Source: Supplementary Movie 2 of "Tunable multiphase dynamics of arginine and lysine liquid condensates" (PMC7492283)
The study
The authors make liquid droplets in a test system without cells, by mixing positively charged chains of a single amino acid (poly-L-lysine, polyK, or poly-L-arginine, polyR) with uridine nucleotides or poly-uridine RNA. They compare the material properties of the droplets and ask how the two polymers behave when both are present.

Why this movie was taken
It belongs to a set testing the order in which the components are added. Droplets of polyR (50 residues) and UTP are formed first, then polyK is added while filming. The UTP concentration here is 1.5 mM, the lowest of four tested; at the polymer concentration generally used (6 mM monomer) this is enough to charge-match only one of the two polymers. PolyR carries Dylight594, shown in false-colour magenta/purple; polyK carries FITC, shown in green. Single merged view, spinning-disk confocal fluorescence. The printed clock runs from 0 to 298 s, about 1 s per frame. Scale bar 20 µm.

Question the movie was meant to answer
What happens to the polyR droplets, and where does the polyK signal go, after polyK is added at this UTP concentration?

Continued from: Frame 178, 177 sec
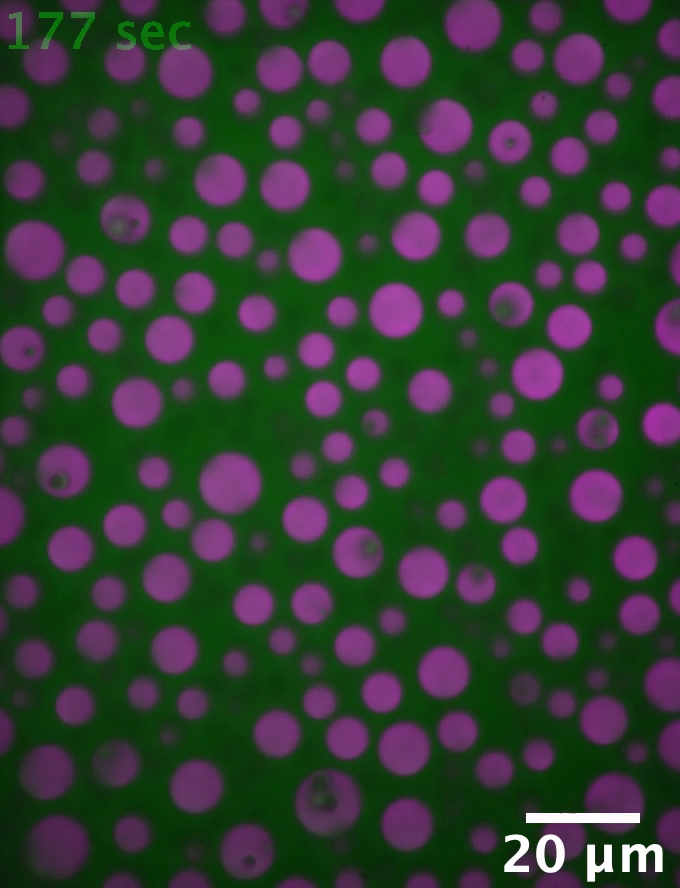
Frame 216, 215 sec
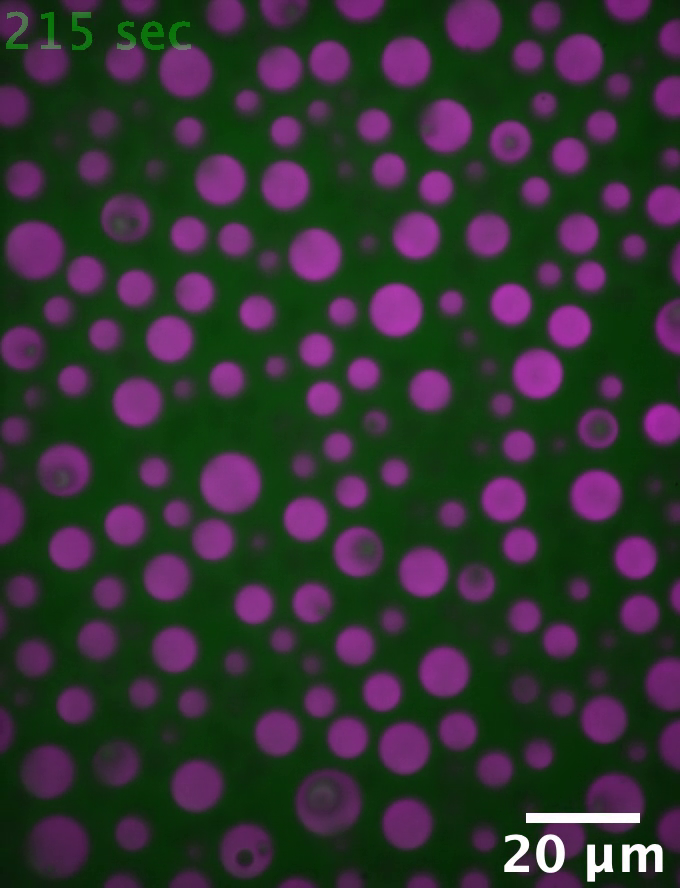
The pockets inside the polyR droplets are now merging with one another and emptying, showing that their boundaries and the polyR around them are still fluid. In the large droplet near the bottom, several dark pockets last to about 183 s, but by 190 s a single round pocket several micrometres across replaces them, as expected if surface tension fuses vacuoles to reduce interface. Two patches in a droplet near the right edge likewise resolve into one round body. The polyR-poor patch in a droplet right of centre disappears within about 6 s, leaving brighter, even Dylight-polyR and a droplet about 4% narrower, which favours expulsion over drift out of focus.

New pockets still form: a droplet at the bottom gains a second one, so internal separation has not finished. Several pockets at the far left and bottom become paler inside, perhaps through polymer recondensing there, although bent light or focus could produce the same look.

No droplets fuse, and polyR keeps enough UTP to stay condensed, but the slow loss goes on: pocket-free droplets narrow by another 2–4%, and the smallest fade as they shrink below the focal plane or drift from it. FITC dims further without enrichment.

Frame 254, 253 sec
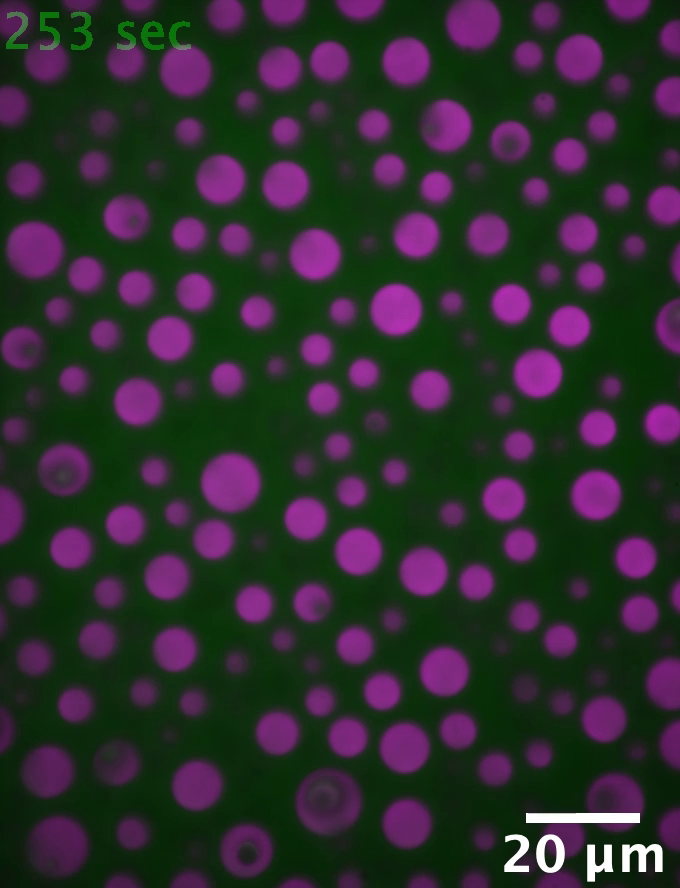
The polyR droplets are now clearing pockets faster than new ones appear, probably as vacuoles reach the surface, the thin polyR film ruptures and their contents join the dilute phase. Three droplets right of centre lose theirs: one between 221 and 228 s, the other two between 228 and 234 s. Each is left evenly filled with Dylight-polyR and smaller, by about 11% in diameter for the one nearest the right edge, while neighbours stay equally sharp. Loss of volume together with the pocket, at staggered times, favours expulsion over refocusing, and comes on top of the slow narrowing of pocket-free droplets, a further 2–4% here. Another droplet at the upper left shrinks abruptly by about 9% as its pocket contracts, perhaps after partial emptying.

Fusion of pockets continues: two in a droplet at the bottom are separate at 247 s but form one larger, ring-like pocket by 253 s. Pockets at the far left and in the large bottom droplet persist, so relaxation is incomplete.

PolyR remains condensed without droplet fusion, and FITC-polyK still dims outside without enrichment inside.

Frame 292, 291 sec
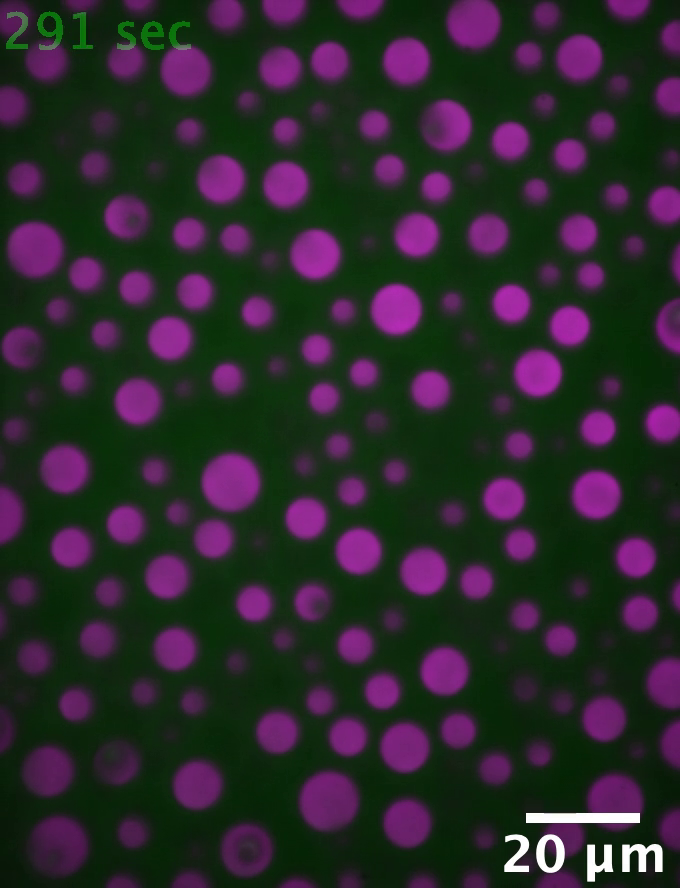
The polyR droplets are finishing much of their internal clearing: at least four more expel their pockets, and no clear new ones form. Two near the bottom empty between 253 and 259 s. The larger loses roughly a tenth of its diameter within about two seconds, or about a quarter of its volume if spherical, which roughly matches its pocket and strongly supports a vacuole rupturing into the dilute phase. Two more, at the far left and upper right, clear between 272 and 278 s and also shrink, by about 9% and 6%. Each is left round and evenly filled with Dylight-polyR, so the dense phase is still fluid enough to reseal.

Other pockets persist for the whole interval, including a ring-like one at the bottom, so emptying probably waits until a pocket drifts close enough to the surface for the intervening film to break.

No polyR droplet of any size fuses, and the large ones do not dissolve, but pocket-free droplets keep narrowing and the smallest keep fading. FITC-polyK stays mainly outside. PolyR has probably kept most of the scarce UTP, with the pockets a transient response to polyK addition.

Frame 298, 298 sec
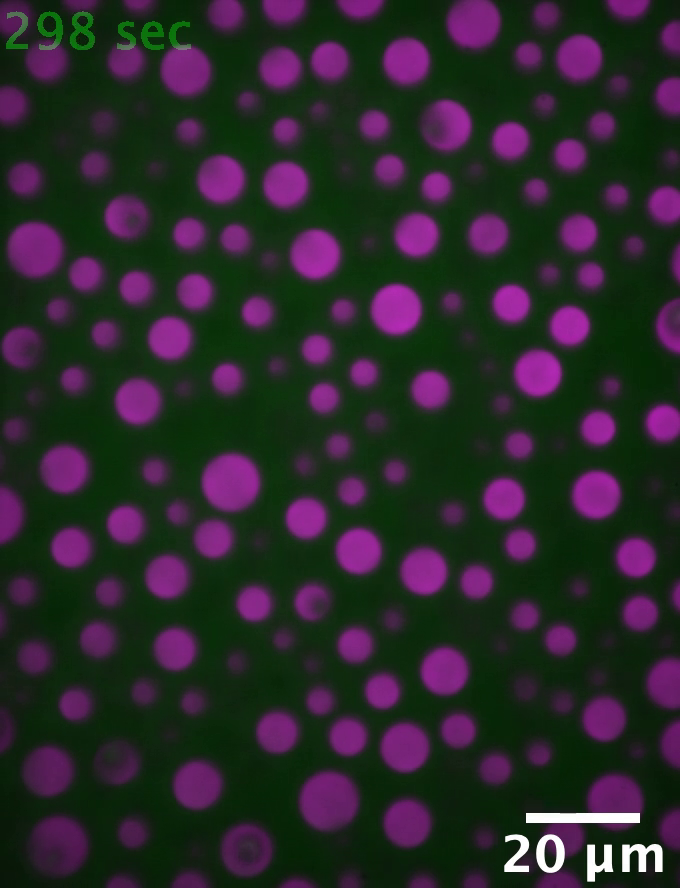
The polyR droplets do not visibly change over these last 7 s: none empties a pocket or fuses, and pockets remain in several droplets, including the ring-like one at the bottom. Clearing comes in separate, abrupt events and the background shrinkage is slow, so a quiet few seconds does not mean either has finished.

The movie ends with polyR still condensed and FITC-polyK mainly in the dilute phase, much dimmer than just after addition. With UTP enough to charge-match only one polymer, this fits polyR holding on to the nucleotide, probably through guanidinium's stronger contacts with phosphate and uracil, while polyK lacks a partner with which to condense. UTP itself is unlabelled, so its retention is inferred. PolyR's hold is not total: pocket-free droplets are now about 13% narrower than at 66 s if large and about 20% if near 8 µm. Modest polyK uptake cannot be excluded, because bleaching and stray light blur the FITC comparison. The pockets and the shrinkage suggest that polyK addition disturbed the droplets' charge or water balance without dissolving them, though without a mock addition, dilution or mixing could also contribute.

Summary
PolyR and UTP form liquid coacervates through many weak charge, hydrogen-bond and stacking contacts. At 0 s, Dylight-polyR fills round droplets evenly. FITC-polyK arrives at 9–10 s, floods the dilute phase and peaks there near 25 s, while the polyR droplets persist. Around 13–17 s, some small droplets gain brief FITC rims and at least six mergers occur, probably because mixing flow or altered surface charge brought droplets into contact. From about 20–25 s, and clearly by 66 s, polyR-poor pockets appear in some droplets. They grow and merge, then many empty abruptly, mainly at 150–280 s, leaving evenly filled droplets up to about a tenth narrower. A few pockets remain at 298 s.

Pocket-free droplets also shrink steadily after about 66 s: by 298 s large ones have lost about 13% of their diameter and those near 8 µm about 20%, and small ones fade. Large droplets keep sharp edges, and a focus step at 42 s changed their size by only about 1%, so much of this is probably real loss of water, UTP or polymer; focus exaggerates it in small ones. FITC dims everywhere, most simply through bleaching.

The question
This movie answers it largely. PolyR droplets remain a separate, condensed phase throughout, with temporary pockets and gradual shrinkage. The polyK signal goes mainly to the dilute phase; over the droplets it stays a little under nine-tenths of the solution's, whatever their size, from about 20 s on. No lasting polyK shell or separate population of polyK droplets forms. The authors' 15 mM UTP movie shows both, so they would have been visible here. In their reverse-order movie at 1.5 mM UTP, polyR added to polyK droplets dissolves them and forms polyR droplets. Together these fit polyR keeping most of the scarce UTP; in related coacervates long polyR also binds UTP strongly and releases polyK (PMC12232295).

Two points stay unsettled. Modest polyK uptake is possible, because stray or refracted light may supply the FITC seen over droplets. UTP is unlabelled, so its retention is inferred. There is no mock addition.

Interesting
1. Pockets are linked to earlier fusion. All six merged droplets I could follow gained pockets, against roughly one in ten of the other droplets above 5.5 µm. One merger took in a FITC-rimmed droplet, and a FITC spot sat inside the product within seconds. Fusion may trap polyK-rich surface material or solution that seeds pockets. Confidence is fairly high for the association and moderate for the cause, since apparently unmerged droplets also form pockets. Test: track every droplet in 3D and compare merged with unmerged ones.

2. Vacuoles grow, merge, then burst, as seen in enzyme-treated DNA droplets (PMC10275875). This could reflect a temporary charge or water imbalance. I am fairly sure they are fluid, but unsure of their contents, because light bent by a pocket makes it look FITC-bright on one side and dark on the other. Test: index-matched imaging, and addition of buffer, salt or unlabelled polyK with labelled nucleotide.

3. Pocket-free droplets slowly shrink, and do so in the 3 mM UTP movie too. PolyK may draw off some UTP, or dilution may dissolve polyR. Confidence in real shrinkage is moderate. Test: measure volumes in 3D and polyR in the supernatant, against a buffer control.

